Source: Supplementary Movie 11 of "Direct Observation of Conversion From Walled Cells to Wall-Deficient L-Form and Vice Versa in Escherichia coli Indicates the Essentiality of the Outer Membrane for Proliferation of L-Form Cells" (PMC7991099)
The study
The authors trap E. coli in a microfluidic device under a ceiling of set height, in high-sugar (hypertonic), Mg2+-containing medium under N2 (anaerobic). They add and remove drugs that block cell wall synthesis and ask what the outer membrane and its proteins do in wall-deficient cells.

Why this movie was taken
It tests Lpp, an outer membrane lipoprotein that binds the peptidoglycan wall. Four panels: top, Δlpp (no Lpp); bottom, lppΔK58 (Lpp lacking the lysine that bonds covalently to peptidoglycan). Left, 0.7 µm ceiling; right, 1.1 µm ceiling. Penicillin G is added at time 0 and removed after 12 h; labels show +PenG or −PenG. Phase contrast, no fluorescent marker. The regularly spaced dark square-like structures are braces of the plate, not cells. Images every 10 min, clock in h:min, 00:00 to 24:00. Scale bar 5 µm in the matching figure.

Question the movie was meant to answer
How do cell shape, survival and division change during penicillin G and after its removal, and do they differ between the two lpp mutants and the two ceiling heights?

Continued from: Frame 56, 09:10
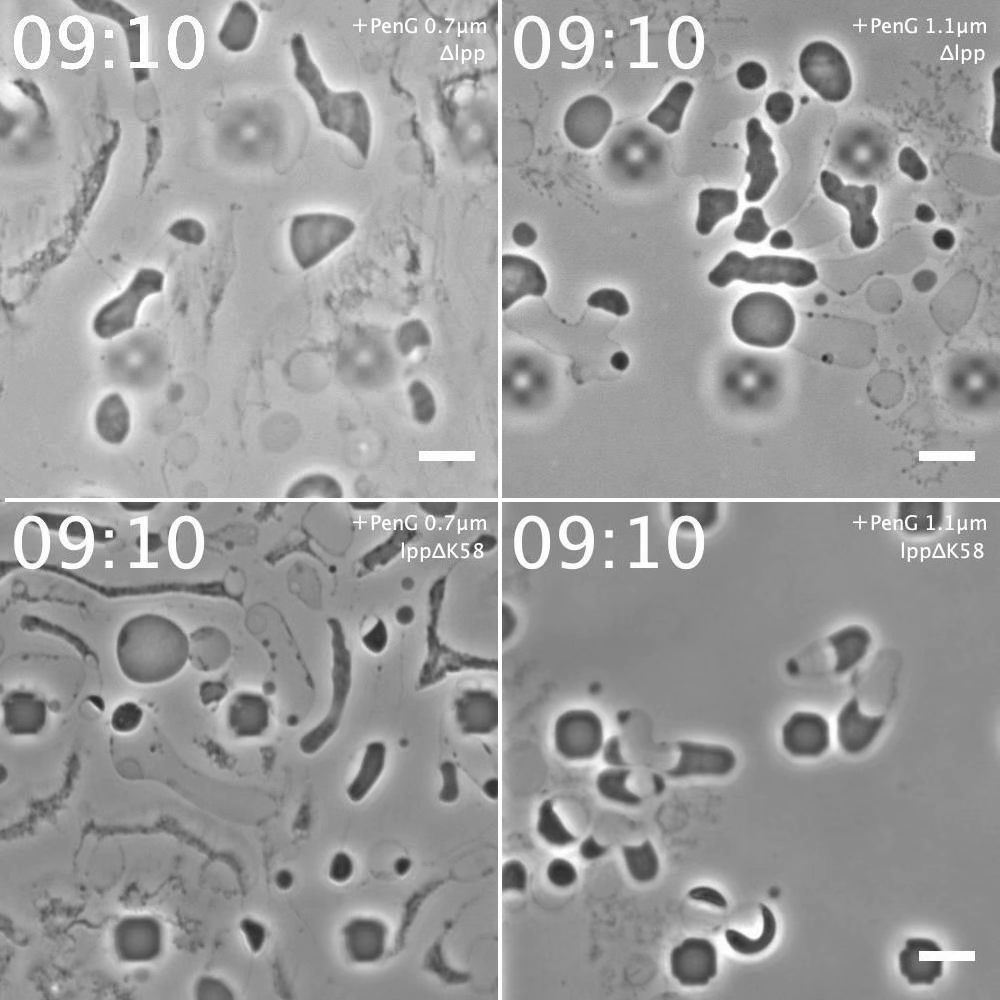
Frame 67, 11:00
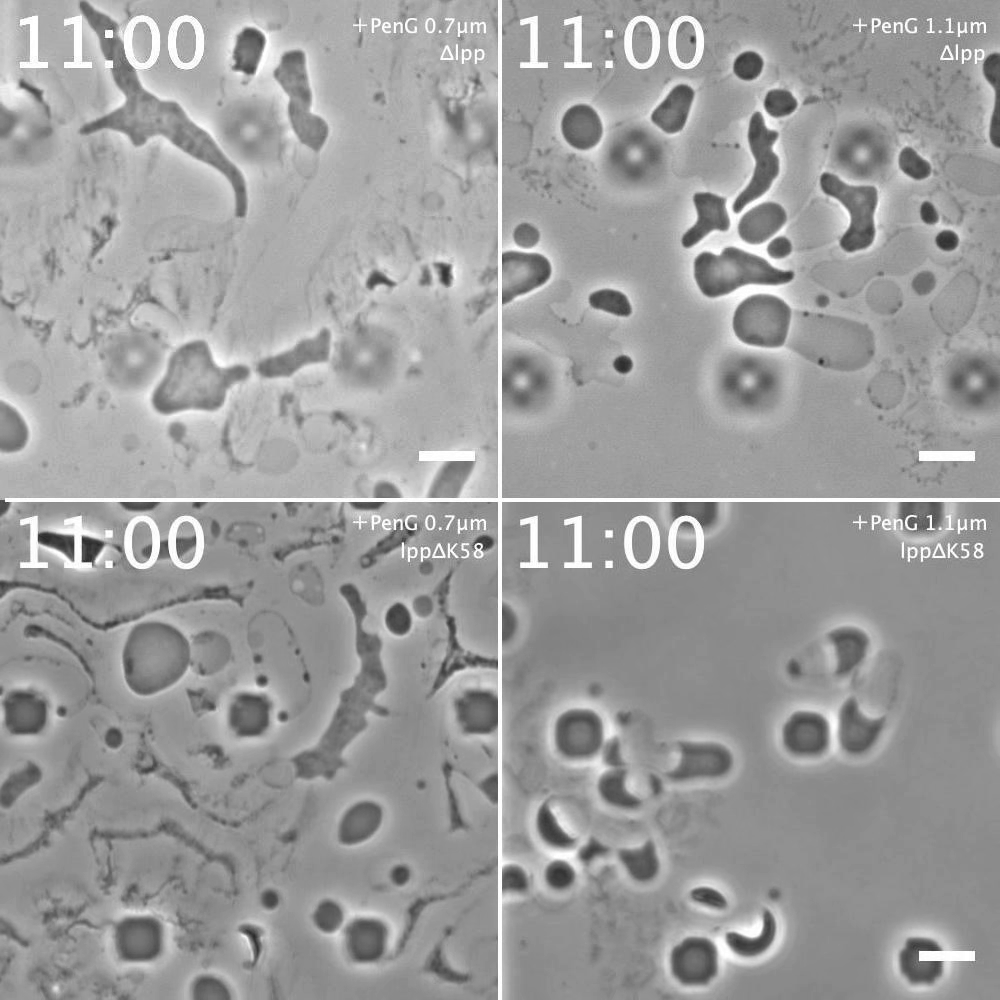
Surviving wall-less cells are still growing and partitioning under penicillin, but their products often fail. Under 0.7 µm, a club-shaped Δlpp cell sheds its narrow arm by 09:30; the arm survives as a pocketed cell and elongates by 11:00. The broad parent bends and sheds a second, tapered tip by 10:00, which turns black and jagged by 10:40, probably from water loss. The parent then extends a beaded arm and by 11:00 has divided into a broad body and a rod-like piece. A large branched Δlpp cell enters, its tip bordered by a pale pocket.

Two other Δlpp cells at this height round into ovals and abruptly become remnants by 09:40 and 10:00, and a large oval at 1.1 µm is lost by 10:00. Rounding may thus mark vulnerability, although other round cells survive.

In lppΔK58 under 0.7 µm, the long curved cell enlarges and sprouts side lobes, so substantial growth continues without the covalent tether. A half-filled condensed cell becomes a dark, filled oval by 09:30, suggesting that some condensation reverses, though viability is uncertain. Another compartment full of spilled cytoplasm ruptures by 10:10. At 1.1 µm, lppΔK58 hardly changes.

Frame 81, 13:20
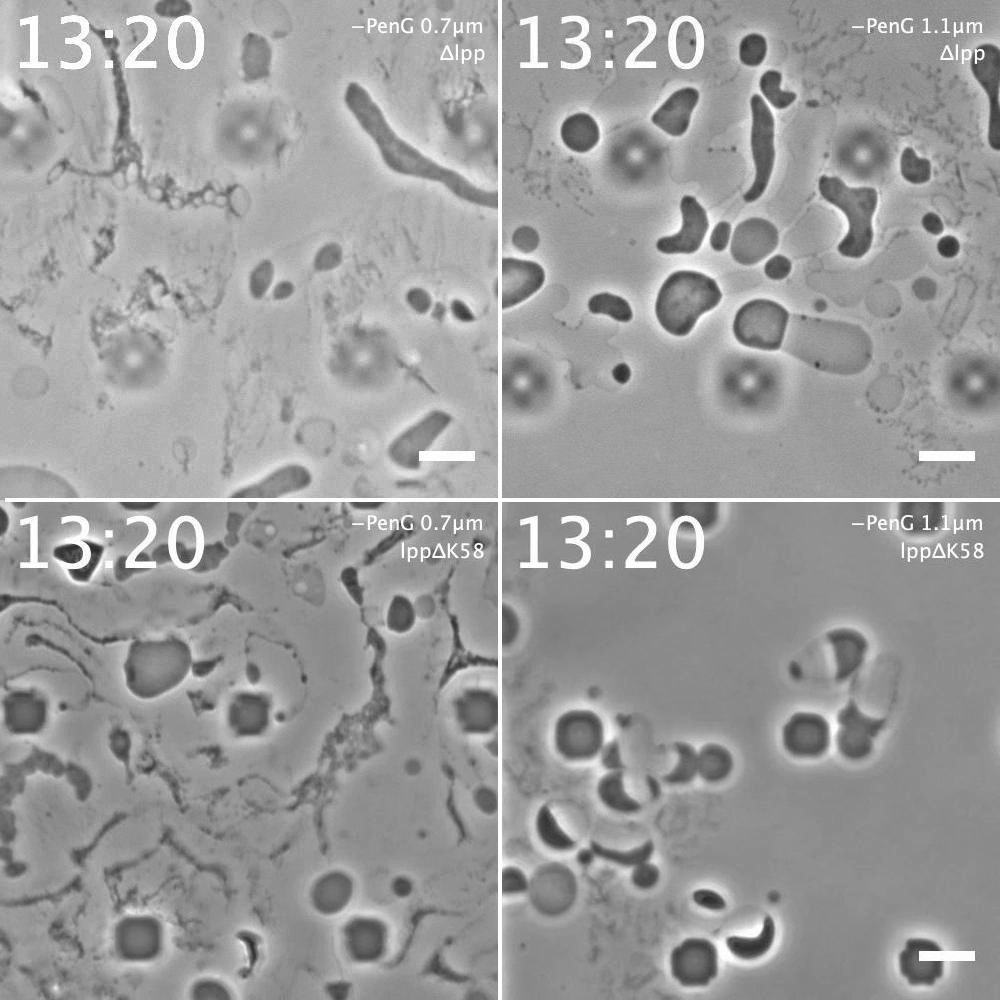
Penicillin G is gone from 12:00, and the first response is that smooth lppΔK58 bodies at the field's edge under 0.7 µm become scalloped from about 13:00 and chain-like by 13:20, though no small rods have returned. Regular constriction along a growing body may mark the restart of septation.

Δlpp under 0.7 µm still sheds pieces without midcell division. The long pocketed cell releases small masses by 11:40, 12:00 and 12:50, all around one pale compartment, so shedding began before drug removal. The parent then becomes long and more even in width, perhaps early wall rebuilding, though earlier cells also narrowed reversibly. The rod-like piece splits by 11:20, and one product enlarges into a wedge.

The large branched Δlpp cell lyses by 11:10, and the lobed lppΔK58 cell by 12:00. Around the medium switch, at 12:00–12:10, a condensed lppΔK58 oval at 1.1 µm fills its shell with grey and a black Δlpp cell under 0.7 µm pales, so the exchange itself may have ruptured or rehydrated them. Black Δlpp fragments also round up. At 1.1 µm, two lppΔK58 cells bulge into smooth round bodies, and a Δlpp cell sheds one end by 13:10.

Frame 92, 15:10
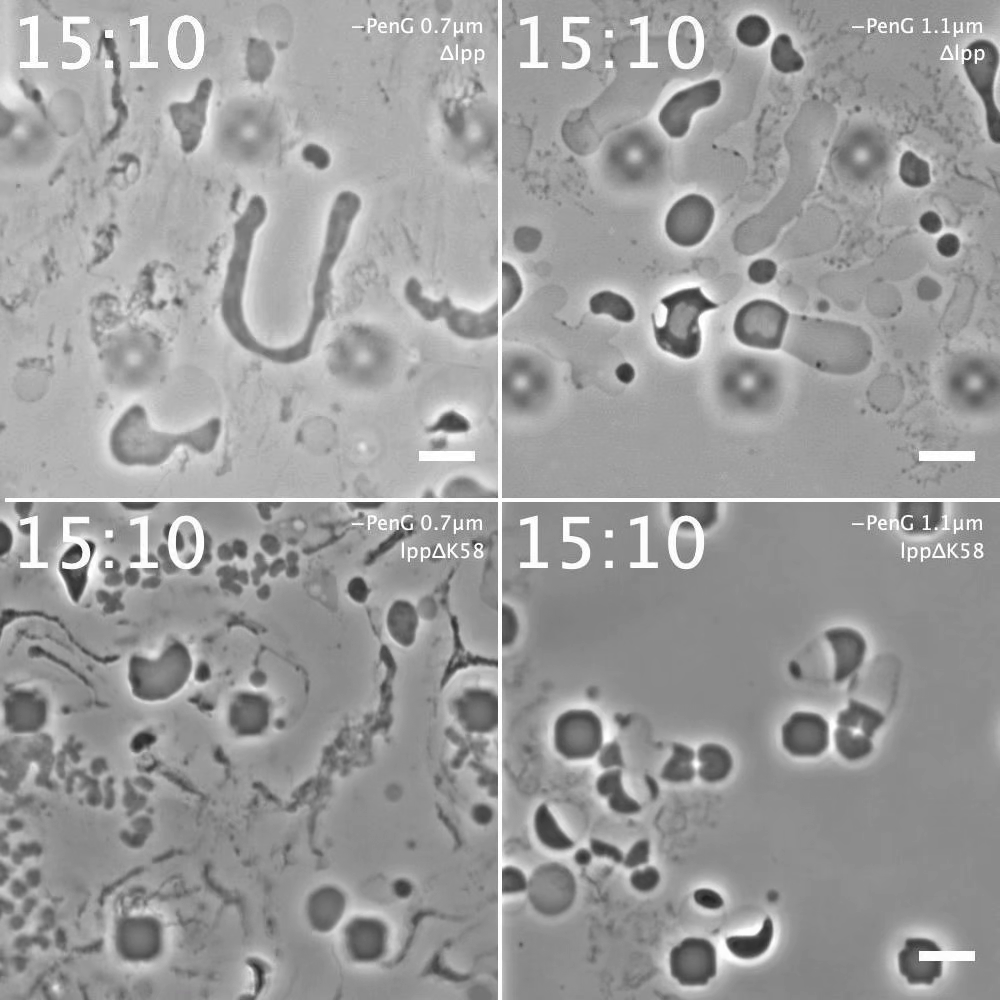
After penicillin removal, lppΔK58 survivors under 0.7 µm are now producing many small cells. The lobed, chain-like bodies at the field's edge break into clusters of compact units, many of them paired, which multiply between 14:20 and 15:10. Restored wall crosslinking probably lets septation work again, although these units are not yet regular rods. The lobing at 13:20 was probably the start of this recovery.

Δlpp under 0.7 µm grows but still divides irregularly. The long cell sprouts an arm, thins, and by 14:30 splits in two and sheds its tip. One product lengthens into an evenly wide U, consistent with partial wall rebuilding. The three shed masses become two by 13:50, when one takes a teardrop shape, and one by 14:10, so their cytoplasms probably fused inside the shared outer membrane; the fused mass then enlarges, so partitioning may be reversible. The black fragments become jagged again.

At 1.1 µm, several Δlpp cells become smooth, pale bodies, probably leaking cytoplasm within sealed outer membranes, while another condenses. lppΔK58 bodies there are subdividing: a straight cleft crosses one cell by 14:10, an arched one separates by 14:50, and others are notched by 15:10, with little increase in size. Septation is probably resuming here too.

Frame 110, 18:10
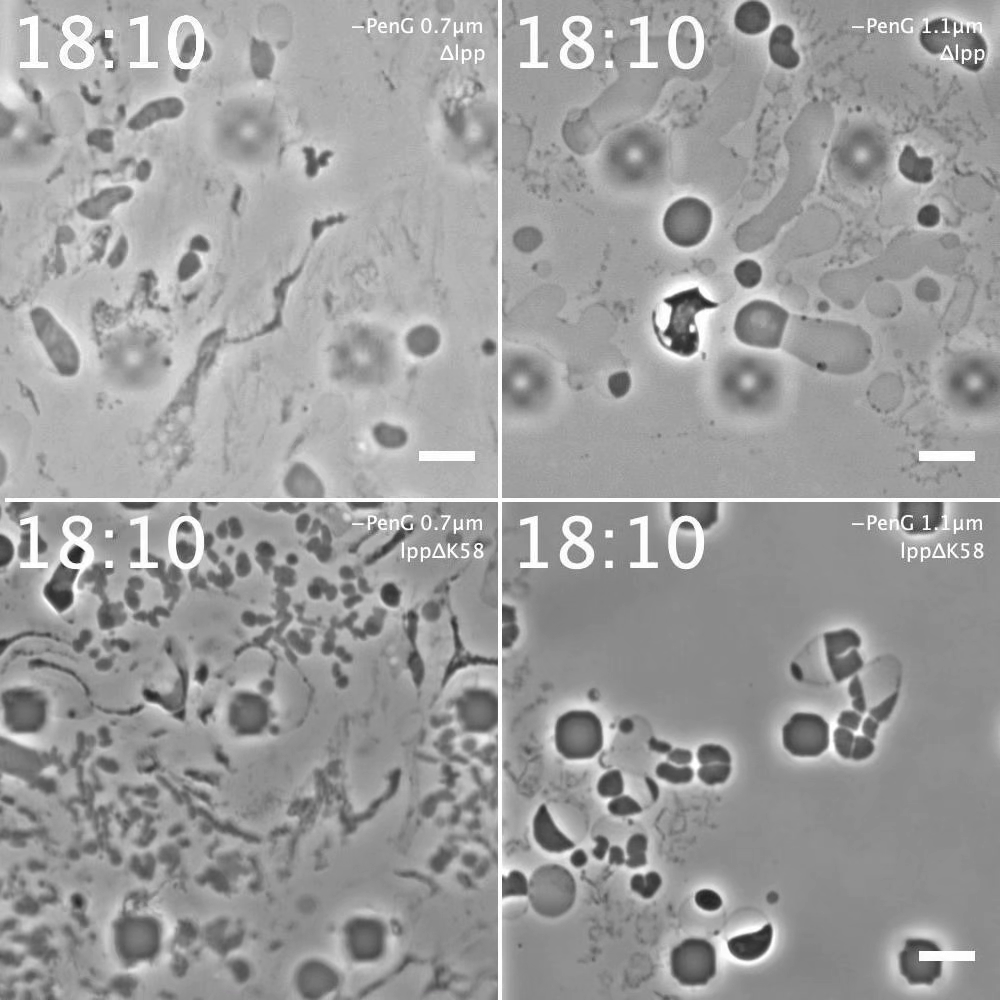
Recovery after penicillin continues in lppΔK58 at 1.1 µm, but only in cells that had not condensed. The body beside a brace becomes a cluster of several units, the neighbouring pair multiplies its lobes, and one mass inside a pale compartment splits by 18:10. Straight, narrow clefts suggest septation, probably as new wall is crosslinked. The much darker crescents stay undivided, so condensation still looks like an arrested state.

Under 0.7 µm, small lppΔK58 units multiply across much of the field, still irregular and chained. The smooth grey oval formed at 05:10, dented since about 14:00, finally collapses by 17:10; a sealed envelope can thus outlast its dead cell by 12 h.

Δlpp recovers less clearly. Under 0.7 µm, the U-shaped cell splits by 15:20 and both halves broaden; one remains intact until 17:10 but is a shrivelled remnant by 17:20. Any wall rebuilding was insufficient. Other Δlpp cells keep shedding pieces, and the compact tip shed at 14:30 forms a pair by 15:20 and a four-lobed cluster by about 17:00, so limited septation may also return without Lpp. At 1.1 µm, one Δlpp cell rounds and enlarges, then is lost by 17:50, while a few others become lobed.

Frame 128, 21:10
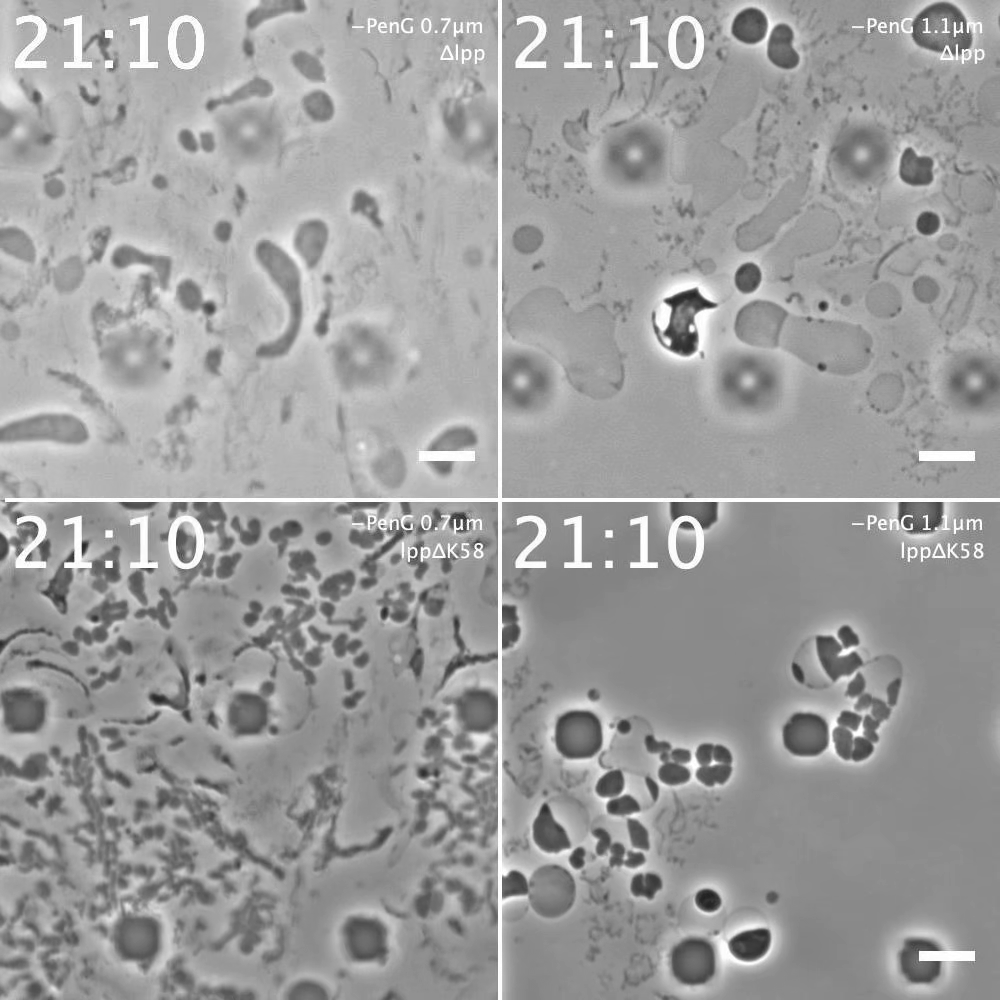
The two mutants' recoveries now diverge clearly. lppΔK58 is rebuilding shape as well as division: under 0.7 µm, its small units cover more of the field, and by 21:10 many are narrow rods, some aligned in rows, although others remain compact. Crosslinked wall is therefore probably again directing elongation and septation, without Lpp's covalent bond. At 1.1 µm, recovery is slower. Lobes multiply inside and beside persistent pale compartments, suggesting division within old outer membrane. One crescent becomes irregular and paler and another thickens, but neither divides.

Δlpp under 0.7 µm still grows and divides without shape control. A body with a thin arm sheds a hooked piece by 19:40, leaves its arm tip as a bead on a thread, becomes club-shaped by 20:10 and a long S by 21:10. A branched cell drops a small piece by 20:20, which forms a compact pair by 20:40, while a short rod-like cell bends irregularly. Orderly septation thus seems rare, and rod shape is not returning. At 1.1 µm, a large round cell disappears by 19:10, and pocketed cytoplasm pales, consistent with leakage; the remaining lobed cells barely change, so their lobing has not led to multiplication.

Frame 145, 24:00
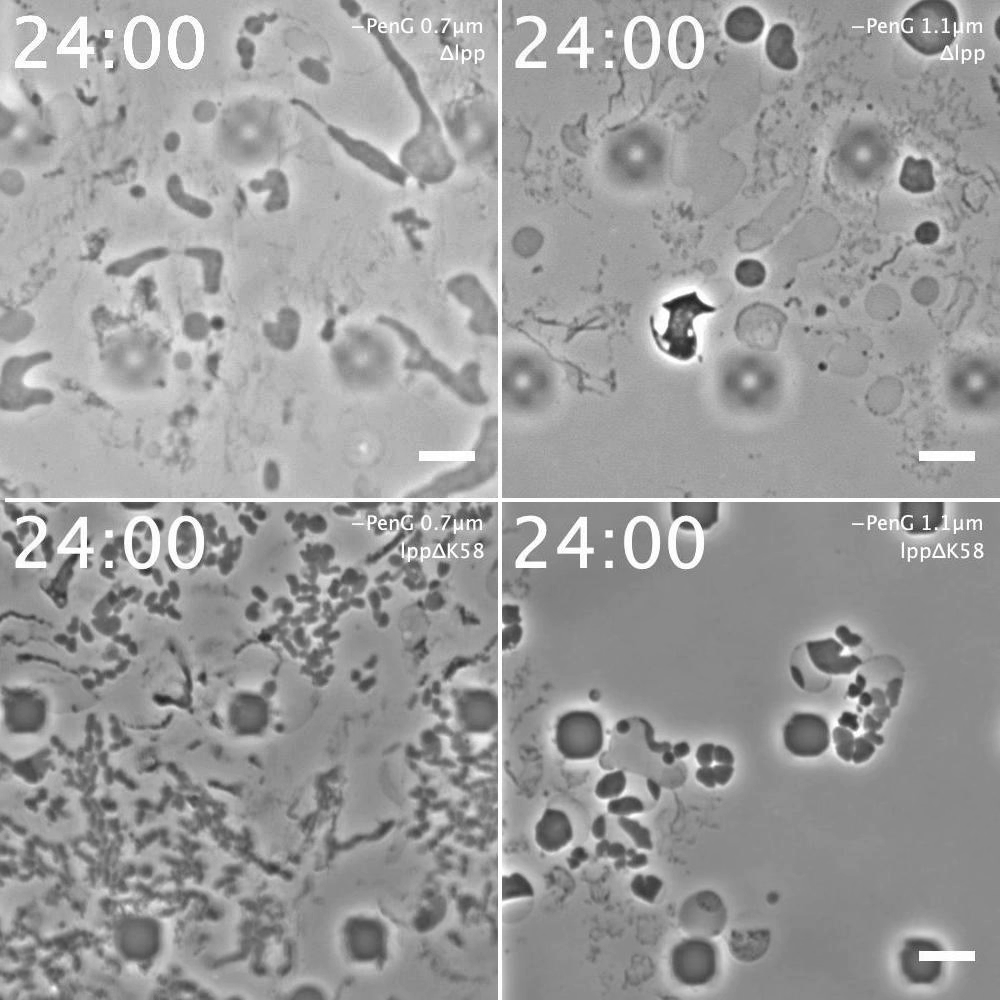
Twelve hours after penicillin removal, Δlpp under 0.7 µm still grows and divides without recovering rod shape. The S-shaped cell becomes a large, branched body by 22:40. Its neighbour enlarges, puts out arms by 22:40 and appears to come apart by 23:30, while a bent cell lengthens into an arch, sheds one end by 23:00 and thins almost to separation by 24:00. Division still follows irregular reshaping, so the wall probably remains too incomplete to set width or a regular division site.

At 1.1 µm, two large pale Δlpp bodies collapse by 22:00, one leaving threads, probably as their outer membranes finally fail. The dark survivors hardly multiply.

lppΔK58 under 0.7 µm keeps its many short rods and compact units, with little further increase. At 1.1 µm its recovery falters: the four-unit cluster stays at four, and some small units turn black by 24:00. A condensed mass fills its pocket with grey by 22:10, and by 22:20 the thickened crescent turns granular and an old grey disc collapses. The first two probably lost their inner membranes, so these condensed cells die without ever dividing. Without wild-type cells here, Lpp's normal contribution cannot be measured.

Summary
In E. coli, crosslinked peptidoglycan sets rod shape and septation, while the outer membrane is a second mechanical layer around the cell. At 00:00 both mutants are short rods. Penicillin G probably lets wall cutting outpace crosslinking: from about 00:50–01:10 the cells bulge but keep growing. Pale pockets, probably swollen periplasm, open beside the cytoplasm. By 03:10 cells branch, and cytoplasmic masses separate while some pockets still join them, so irregular division continues without normal septation. Cells also lyse, abruptly or after condensing, and some become smooth grey ovals, probably as the inner membrane ruptures inside a sealed outer membrane. By 11:00 lppΔK58 under 0.7 µm is mostly debris.

After removal at 12:00, lppΔK58 survivors under 0.7 µm become lobed by 13:20, make compact units by 15:10 and many short rods by 21:10, consistent with renewed wall crosslinking. At 1.1 µm its uncondensed cells subdivide into clusters. Δlpp still grows and divides irregularly under 0.7 µm and hardly multiplies at 1.1 µm.

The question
Partly. Both mutants lose rod shape, divide irregularly and suffer lysis at both heights. Under 0.7 µm, cells spread more and divide longer. At 1.1 µm, the area covered by lppΔK58 stops increasing by about 04:20, with condensed crescents, whereas Δlpp mostly reshapes and rounds (11:00). Recovery differs most: at 24:00 lppΔK58 has many short rods under 0.7 µm but only clusters at 1.1 µm, while Δlpp has a few compact pairs or lobed clusters but no rod population at either height. This suggests that Lpp helps recovery even without its covalent bond. With one field per condition, few cells and cells drifting in, chance is a real alternative: in other work only 18% of wild-type penicillin L-forms reverted to rods (PMC11589767). With no wild type here, Lpp's normal contribution is not measured.

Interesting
Cytoplasmic partitioning may be reversible. In Δlpp under 0.7 µm, three masses around one pocket become two by 13:50 and one by 14:10, suggesting inner-membrane fusion inside a shared outer membrane. Confidence is moderate, because overlap or movement could mislead. Differently coloured inner- and outer-membrane markers, plus photobleaching for cytoplasmic continuity, would test it.

Division returns before rod shape. In lppΔK58, clefts produce compact units by 14:10–15:10 at both heights, but a clear rod population appears later, and only under 0.7 µm. Other work agrees: division precedes elongation when wall-less E. coli revert, and septal wall synthesis alone can make L-forms uniformly oval (PMC11589767). Confidence in the order is moderate, because some early units are already elongated. FtsZ and MreB fusions with fluorescent D-amino acids would test it.

Condensation looks like arrest at 1.1 µm. The lppΔK58 cells that subdivide after removal had not condensed; the darker crescents last for hours without dividing, and two condensed cells rupture internally by 22:10–22:20. One crescent becomes paler and irregular but never divides. They may be plasmolysed, with cytoplasm losing water to the swollen periplasm. Confidence is moderate; membrane-potential and permeability dyes during osmotic shifts would test it.

